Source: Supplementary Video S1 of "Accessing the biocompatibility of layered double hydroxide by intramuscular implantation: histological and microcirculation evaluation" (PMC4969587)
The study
The authors implant compacted tablets (5 mm x 2 mm) of layered double hydroxide, Mg2Al-Cl or Zn2Al-Cl, between the external and internal muscle layers of the abdominal wall of adult female Wistar rats. They examine the surrounding tissue 7 and 28 days later by histology and live imaging; sham-operated rats receive no tablet.

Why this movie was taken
It shows the muscle over an Mg2Al-Cl tablet 7 days after implantation, in an anaesthetised rat, before tissue collection. It is a single greyscale view by Sidestream Dark Field (SDF) videomicroscopy, which lights the tissue with pulsed polarized green LED light. No dye or label is used: blood absorbs the green light, so vessels containing red cells look dark on paler tissue. Each frame covers about 1 mm2 of muscle with microvessels. Recorded in real time; frame interval not stated, and no clock or scale bar is printed.

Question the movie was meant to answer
What do the microvessels over the tablet look like at this time, and how does blood move through them?

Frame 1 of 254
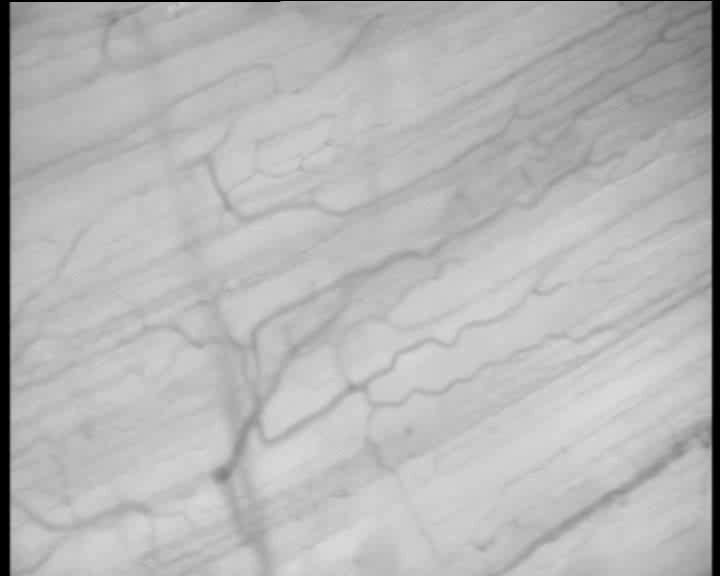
Abdominal-wall skeletal muscle is being perfused here by a network of red-cell-filled microvessels, one week after an Mg2Al-Cl tablet was placed between its layers. The muscle fibres form the pale, parallel striping, and most of the finest vessels run along them, the usual arrangement in skeletal muscle, where arterioles feed capillaries that exchange oxygen and metabolites with the fibres before venules collect the blood. Haemoglobin absorbs the green light, so what shows is the column of red cells; vessel walls and cell-free plasma stay invisible.

Near the centre, a short trunk divides into several branches that turn to follow the fibres. Its darkest end is probably where it dives toward deeper tissue, close to a broad, blurred pair of vessels crossing the fibres below the focal plane, perhaps a paired arteriole and venule. Whether the trunk feeds or drains its branches depends on flow direction, which one frame cannot give.

The visible columns are mostly continuous, with no obvious haemorrhage. Two branches are wavy; in other muscles capillaries buckle as fibres shorten, but remodelling around the implant is also possible, and sham tissue would be needed to decide. The coming frames test whether these filled vessels actually carry moving blood.

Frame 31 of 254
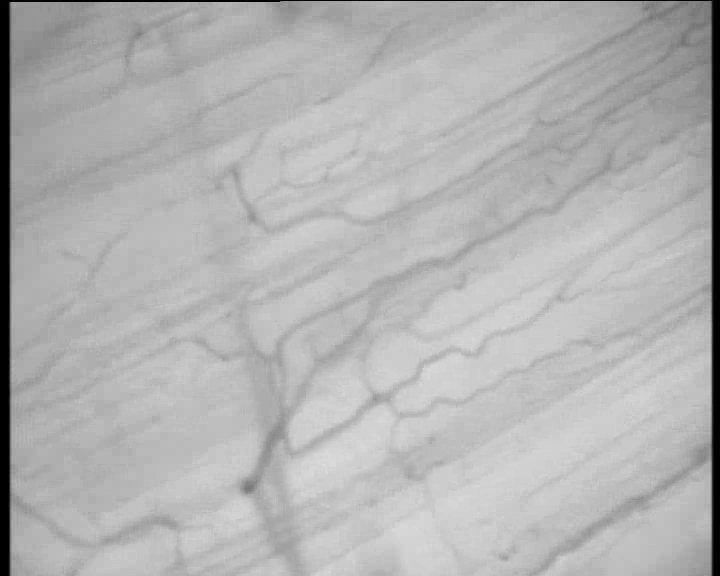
The muscle and its vessels move as one sheet here, staying nearly still for most of the interval and then shifting together by about the width of one or two fibres near the end. The trunk, its branches and the fibres travel together, so this is tissue displacement rather than blood flow. In an anaesthetised rat, a breath lifting the abdominal wall is a likely cause; a slip of the probe could look the same.

The deeper crossing pair fades over part of its length after the shift, probably from a change of focus rather than lost perfusion. The wavy branches keep their bends, only slightly softened, so any change in fibre length was small or merely defocus.

The main red-cell columns stay filled and no vessel visibly empties or leaks. No plasma gap can be followed along a column, so flow is neither shown nor excluded, and whether the trunk feeds or drains its branches remains open.

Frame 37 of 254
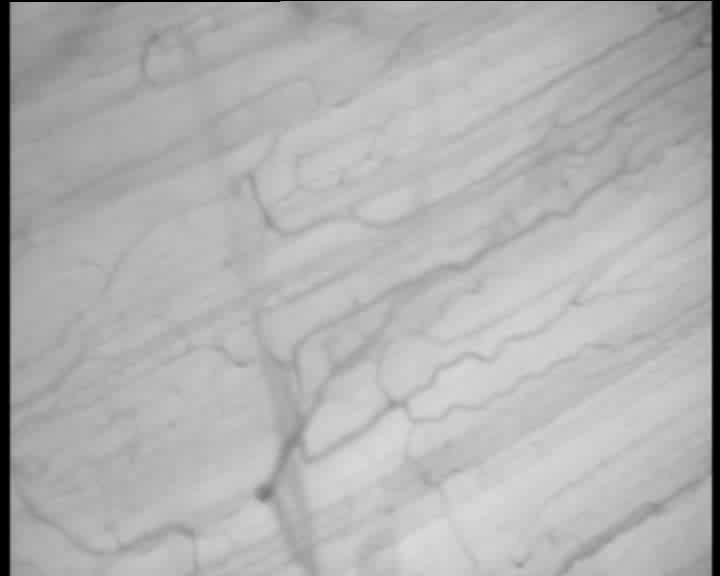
The muscle sheet is completing an excursion and starting back, which strengthens the case for a breath moving the abdominal wall. Fibres and vessels continue together in the direction of the last shift, slow to a near stop, then retreat slightly in the final frame. A slowing and turning movement fits inspiration giving way to expiration, though one small reversal cannot rule out a wobble of the probe.

The tissue has probably also changed depth relative to the focal plane. A small loop beside the fibres and a long curved vessel on the far side of the crossing pair become easier to trace, while a short side twig near the wavy branches fades. Such vessels were most likely already filled, because recruiting capillaries would not normally coincide with movement of the whole sheet.

The trunk and its branches keep their calibre and bends, with no sign of constriction or leakage. No cell or plasma gap can be followed through them, so flow direction remains unresolved.

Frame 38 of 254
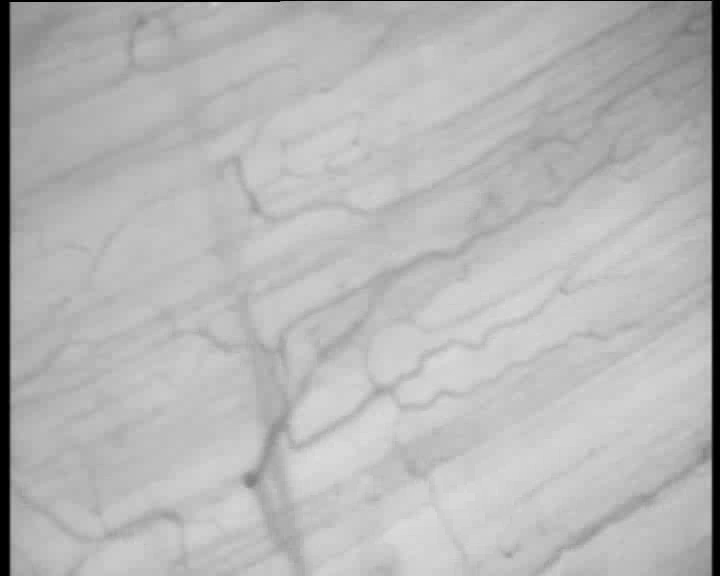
The muscle is now being carried back quickly and as a single sheet, so the turnaround begun in the last note has become a real excursion. In one frame step, fibres, trunk, branches and the deeper crossing pair move together by roughly a fibre's width, much faster than the near stop just before. A slow turn followed by a rapid return fits passive recoil of the abdominal wall in expiration, though a repeat would be needed to exclude the probe.

The fibres probably do not contract to produce this. The distance from the trunk's end to the wavy branch point, and the spacing of the bends beyond it, stay essentially unchanged, whereas shortening should draw them together. The bends look slightly crisper and one limb of a small side loop fades, most likely because the tissue also shifts in depth.

The main branches stay filled at similar calibre. Bulk motion this large hides any red-cell movement, so flow direction remains open.

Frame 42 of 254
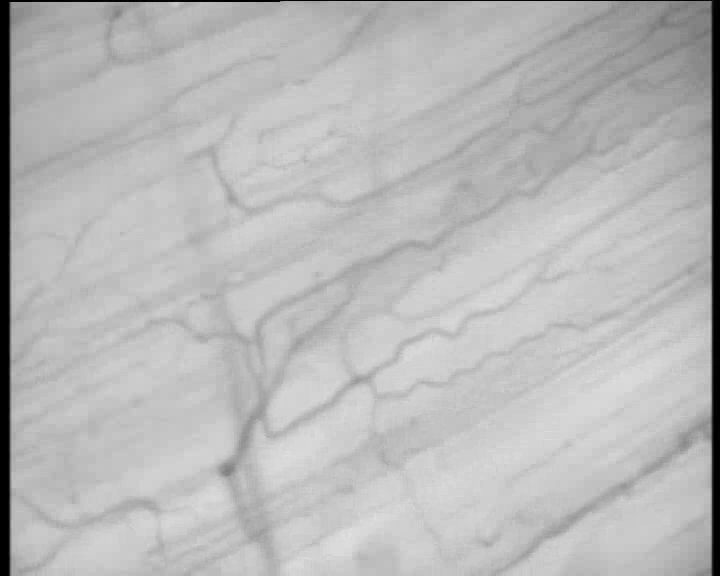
The abdominal wall is finishing its rapid return and coming to rest. Fibres and vessels keep travelling together in the direction they took in the last note, covering most of the distance in the first two frame steps and almost none in the last. A fast start that tapers off without rebounding fits an elastic wall settling as expiration ends, although a probe slip that stopped could look similar.

The muscle is carried rather than shortened: the trunk's end and the wavy branch point remain the same distance apart, and the bends keep their spacing. As motion slows, the deeper crossing pair separates into distinct dark lines, and a long curved vessel beyond it becomes easier to follow, probably because blur falls and focal depth changes, not because perfusion rises.

The main branches stay filled at similar calibre, so the movement does not visibly compress them. No cell or plasma gap can be tracked even in the last, nearly still step; flow direction remains open.

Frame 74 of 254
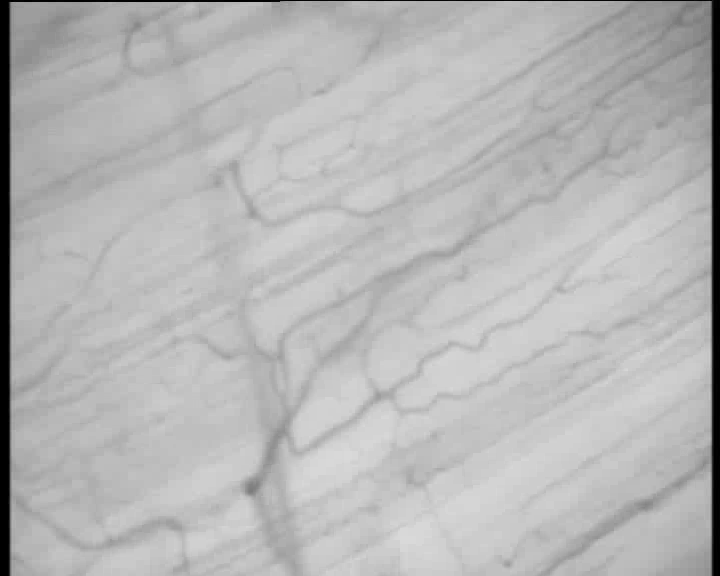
The abdominal wall rests through most of this interval, drifting only slightly, and then begins what looks like another excursion. Fibres, trunk, branches and the deeper crossing pair move together by about a fibre's width in the last few frames. The earlier excursion also followed a long, nearly still phase, and roughly 40 frames separate the two onsets. This recurrence favours breathing over an isolated probe slip, although two cycles do not establish a rhythm.

The muscle is again carried without clear shortening: the trunk's end and wavy branch point keep their separation, and the bends persist. After the shift, fine vessels linked by short cross-connections beside the fibres stand out better, resembling the anastomoses known between muscle capillaries. A change of focal depth explains this better than new perfusion.

Even during the pause, the main branches stay filled at similar calibre, with no visible leakage. Their uniform columns offer no cell or plasma gap to follow, so flow direction remains open.

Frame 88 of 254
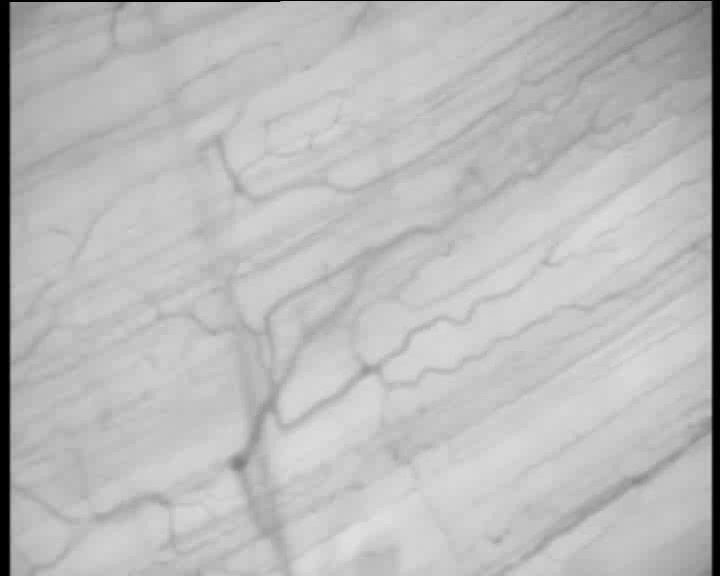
The abdominal wall completes a second excursion with the same sequence as the first, so breathing is now the best explanation and an isolated probe slip is unlikely. Fibres and vessels first continue slowly outward, then turn back quickly and settle almost to rest by the end. About 42 frames separate the two rapid returns, which again fit passive expiratory recoil. The return is incomplete, however: the muscle now lies about half a fibre's width or more farther along the fibres than in its last rest, so recoil is probably accompanied by a little slip against the probe or slow settling of the wall.

The muscle is still carried without measurable shortening: the trunk's end and wavy branch point keep nearly the same separation, as do landmarks farther along the upper wavy branch. The bends therefore do not straighten and fold with each breath.

As the tissue settles, the broad oblique branch from the trunk pales while the neighbouring wavy vessels stay distinct, and a fine, tortuous mesh emerges beside a long vessel farther along the fibres. These opposite changes suggest vessels at different depths rather than altered perfusion. Remodelling could produce such a mesh, but normal anatomy could too. The main columns stay filled, with no trackable flow direction.

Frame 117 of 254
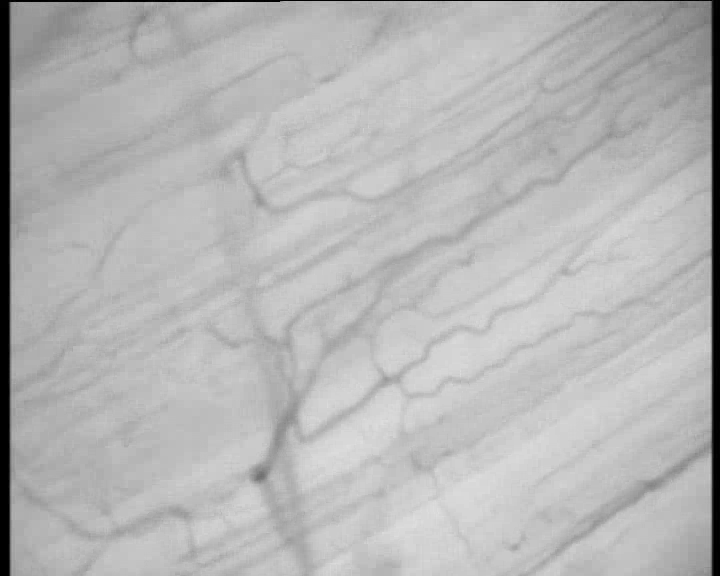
The abdominal wall goes through another rest and starts a third outward excursion, which makes breathing by far the likeliest cause. The muscle first creeps slightly further in the return direction, as a passive wall settling late in expiration might, then turns by about frame 112 and moves quickly outward by frame 117. The three outward onsets lie roughly 40 frames apart, so a rhythm is now better supported.

The muscle again shifts as a sheet: the trunk's end, the wavy branch point and landmarks along the upper wavy branch move by nearly the same amount, with no clear shortening.

The fine mesh stays visible throughout the rest and fades as the wall lifts, while the oblique branch from the trunk regains contrast. This reversal with breathing strengthens the depth explanation over changing perfusion. The trunk and its branches stay filled without visible leakage, but even during the rest no cell or plasma gap can be followed, so flow direction remains open.

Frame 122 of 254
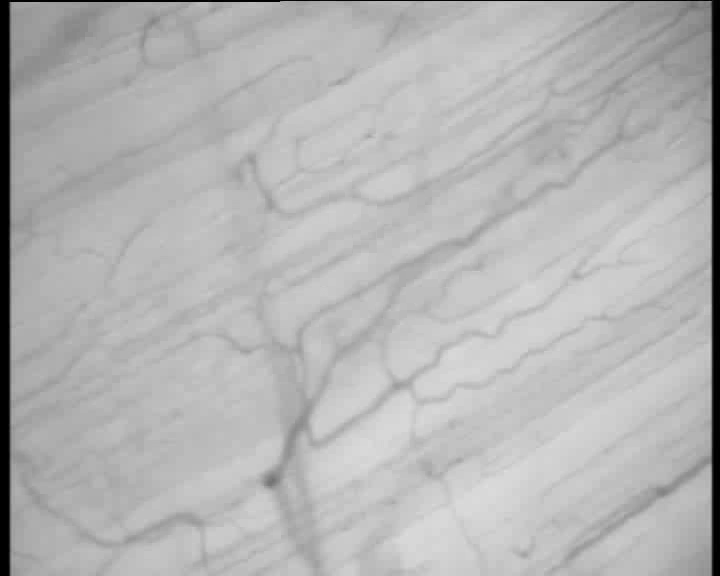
The abdominal wall reaches the top of its third outward excursion. Fibres, trunk, branches and the deeper crossing pair continue together in small steps, which matches the slow late phase of the two earlier breaths, then almost stop; in the final frame they edge back very slightly across the fibres, probably the first sign of the turnaround.

The muscle still shows no clear shortening: the trunk's end and wavy branch point keep their separation, and the bends persist.

The small loop beside the fibres becomes traceable as a nearly closed ring, as it did late in the first excursion, and the linked fine vessels near it sharpen, while part of the deeper crossing pair and the long curved vessel beyond it fade. Because the loop returns at the same phase of the breath, a repeating change of depth explains it better than capillaries opening. Two small dark specks appear among the fine vessels; they could be red cells or points where a vessel dips, but they cannot be followed. The main columns stay filled, with flow direction unresolved.

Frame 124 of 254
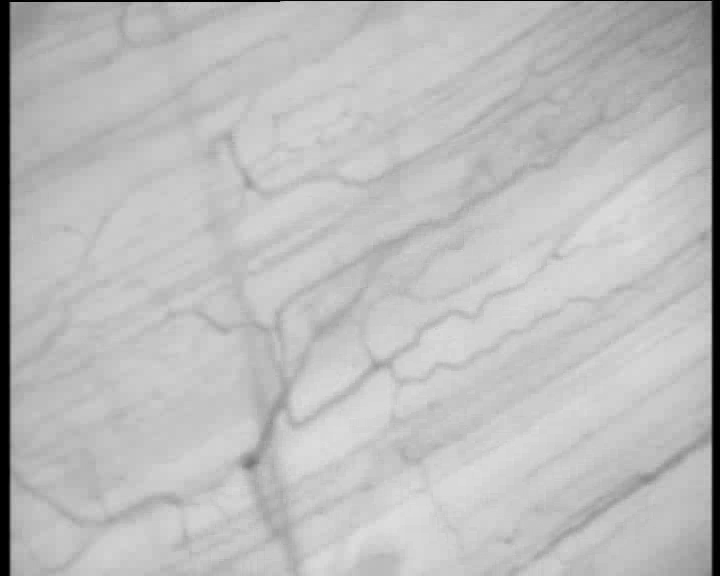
The abdominal wall now turns back from its third excursion and begins a quick return, probably passive recoil in expiration as in the two earlier breaths. Fibres, trunk and branches move together by about a fibre's width over two frame steps, the second somewhat larger than the first. This return starts roughly 42 frames after the previous one, the same spacing as before, so regular breathing is now strongly supported.

The muscle is carried without measurable shortening: the trunk's end and wavy branch point keep their separation, and the bends persist. The linked fine vessels and small loop lose definition, while the deeper crossing pair and the long curved vessel beyond it become easier to follow. This repeats the earlier return and again favours changing depth over altered perfusion. The two dark specks are lost as movement resumes, so they give no evidence of travelling red cells. The main columns stay filled; flow direction remains open.

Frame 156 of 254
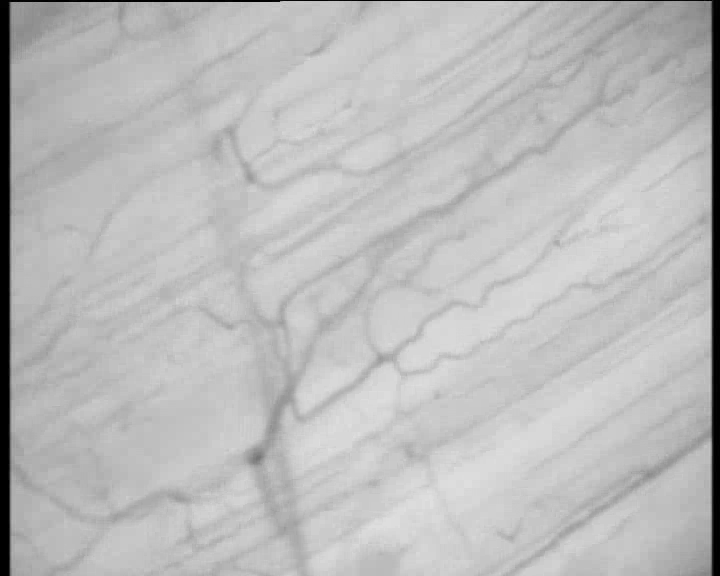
The abdominal wall finishes its third return, rests, then begins a fourth outward excursion, so the pattern of short breaths separated by longer pauses holds. The tissue covers most of the remaining distance by about frame 129 and barely drifts until frame 151. By frame 156 fibres, trunk and branches have moved outward together, about 40 frames after the previous onset.

The muscle still shows no clear shortening, as the trunk's end and wavy branch point keep nearly the same separation and the bends persist. During the pause the tortuous mesh is visible; with the lift it fades while the linked fine vessels sharpen, again favouring changing depth over recruitment. The oblique branch does not fit the phase pattern I gave earlier: here it stays dark through the pause and pales on lifting, so its contrast is weak evidence about depth.

The main columns remain filled without visible leakage. Their uniformity offers no cell or plasma gap to follow even at rest, leaving flow direction and speed unresolved.

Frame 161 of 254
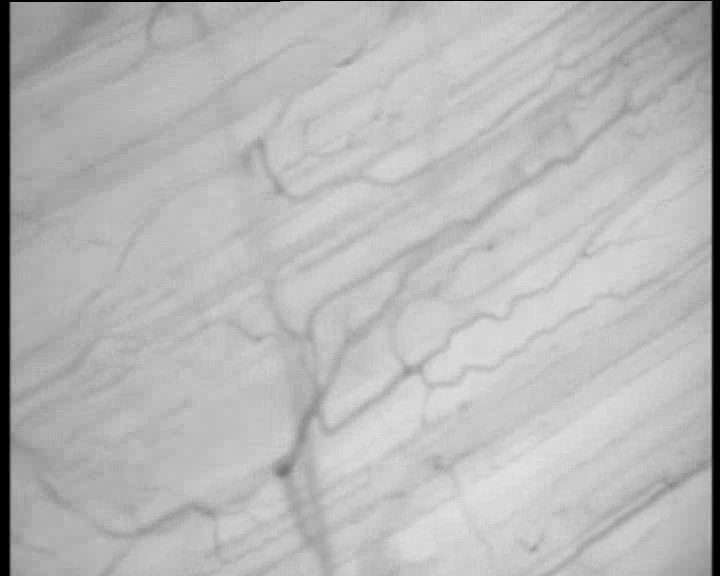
The abdominal wall is still lifting through its fourth outward excursion, without yet turning back. Its steps shrink over the first four frames, as in the slow late phase of earlier breaths, but the last step is nearly twice the one before it and as fast as the start of the interval. The lift has therefore picked up again rather than run out, and the muscle has already gone farther from its last rest than it did in the third breath.

The muscle is carried as a sheet: the trunk's end, the wavy branch point and a landmark farther along the upper wavy branch shift almost equally, so neither fibre shortening nor stretch is evident. The bends persist too.

Part of the deeper crossing pair pales, as it did near the top of the third breath, again favouring depth over lost perfusion. Small dark specks also show again among the linked fine vessels. Their return at a similar phase makes fixed points, such as where vessels dip, likelier than passing red cells. The trunk and its branches remain filled at similar calibre without visible leakage, and flow direction remains unresolved.

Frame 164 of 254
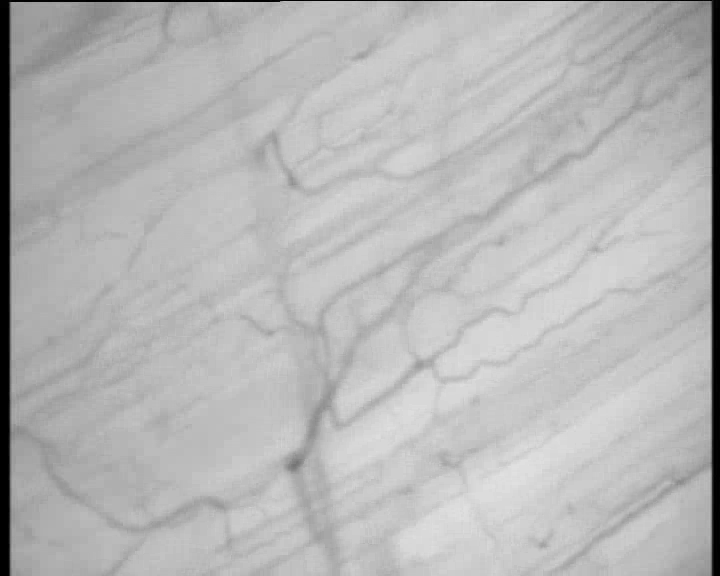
The abdominal wall keeps moving near the top of its fourth breath, sliding the muscle by about half a fibre's width, almost entirely along the fibres. The first step is the largest; in the last step the sheet stops advancing and shifts back across its fibres. This falls about 42 frames after the third return began, when a turnaround is due, so recoil may be starting, but one such step cannot establish it.

The sheet is not perfectly rigid here. Fibres around the linked fine vessels slide somewhat further than those beyond the wavy branches, suggesting slight shear between bundles or a tilt of the surface. Along the fibres there is still no sign of shortening: the trunk's end and the wavy branch point keep the same separation.

The dark specks among the linked vessels weaken while the vessels themselves stay traceable, probably through a change of depth. The trunk and branches remain filled at similar calibre; flow direction is unresolved.

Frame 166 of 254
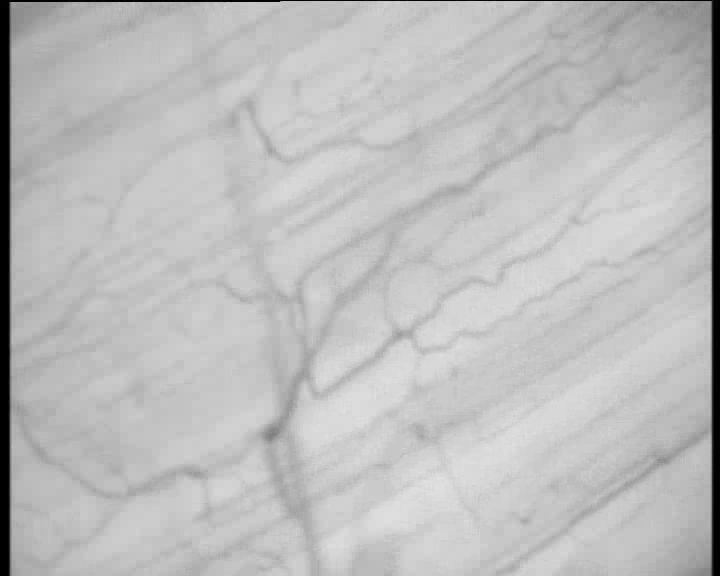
The abdominal wall is now almost certainly recoiling from its fourth breath, settling what was open at frame 164. Over two large, similar steps, the second slightly smaller, the muscle moves by about a fibre's width or more, almost straight across its fibres. The timing, about 42 frames after the third return began, fits passive expiration, and the linked fine vessels lose definition while the tortuous mesh farther along the fibres reappears, as in earlier returns.

The sheet again moves unevenly: muscle near the linked vessels travels clearly further than muscle beyond the wavy branches. Because this difference lies mainly across the fibres, it could reflect slight spreading between bundles or a tilting surface. Along the fibres, the trunk's end and wavy branch point keep nearly the same separation, so active shortening still has no support.

The trunk and main branches stay filled at similar calibre through this fast movement, without visible leakage. No cell or plasma gap can be tracked, leaving flow direction unresolved.

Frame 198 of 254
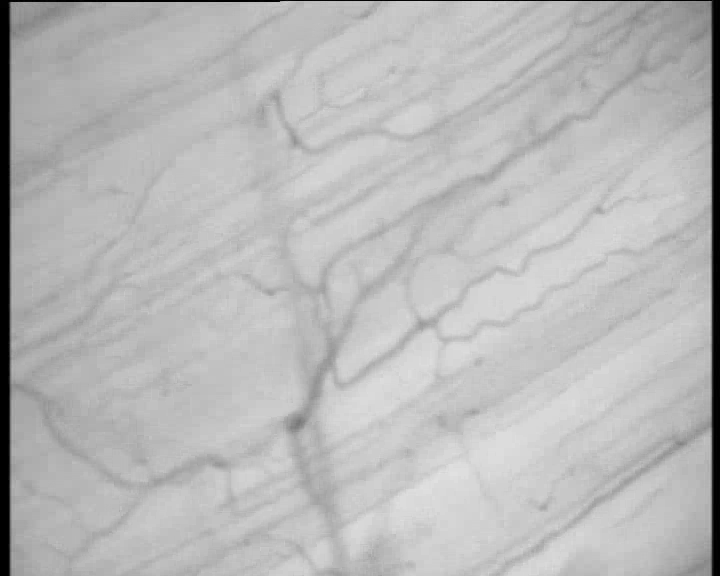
The abdominal wall completes its fourth return by about frame 171 and goes well past its previous resting place, by more than a fibre's width, farther along the fibres and back across them. Elastic recoil alone should restore the old position, so the tissue has probably also slipped against the probe. During the pause the muscle creeps on by about a third of a fibre's width and is almost still from about frame 182. A fifth outward excursion starts near frame 191, roughly 39 frames after the last, so the short-breath, long-pause rhythm continues, and by frame 198 fibres and vessels are sliding outward together.

The trunk's end and wavy branch point keep their separation and the bends persist, again giving no sign of fibre shortening. The twig below the wavy branch point is faint during recoil but traceable throughout the rest, so it was probably blurred or out of focus rather than closed. The tortuous mesh fades with the lift, as before.

A small dark spot beside the deeper pair holds its place relative to the trunk from about frame 182 to 193. A fixed spot is more likely a vessel dipping or seen end-on than a travelling red cell. The main columns stay filled at similar calibre without visible leakage, but nothing can be followed along them at rest, leaving flow unresolved.

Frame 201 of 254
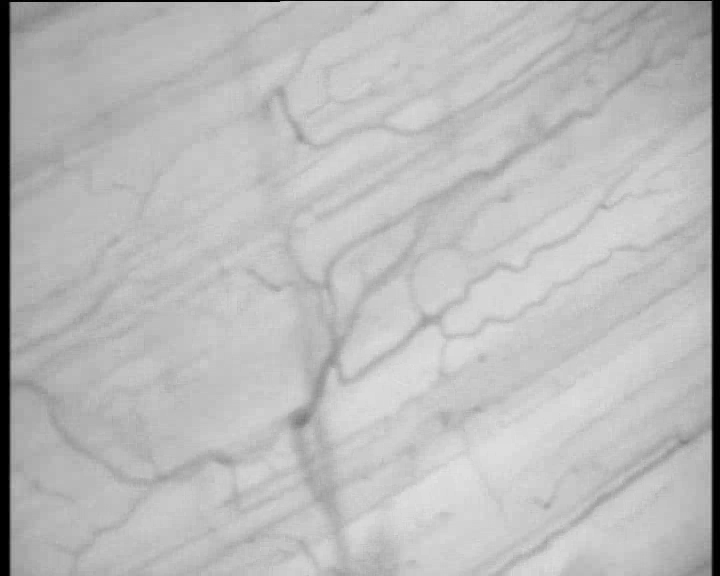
The abdominal wall is still being carried by its fifth breath, and its path bends sharply in the last step. Fibres and vessels first slide on obliquely outward in shrinking steps, then move back across the fibres. The fourth breath took a similar bend just before its recoil, but this bend comes only about 37 frames after that one, somewhat earlier than the usual 42. It could be the start of expiration or a late turn of the lift, and a single step cannot separate them.

The muscle still shows no clear shortening, as the trunk's end and wavy branch point keep nearly the same separation and the bends persist. The long curved vessel beyond the crossing pair pales, as it did late in the third lift, which again fits a repeating change of depth better than lost perfusion. The trunk and main branches stay filled at similar calibre without visible leakage, and no cell or plasma gap can be followed, so flow direction remains open.

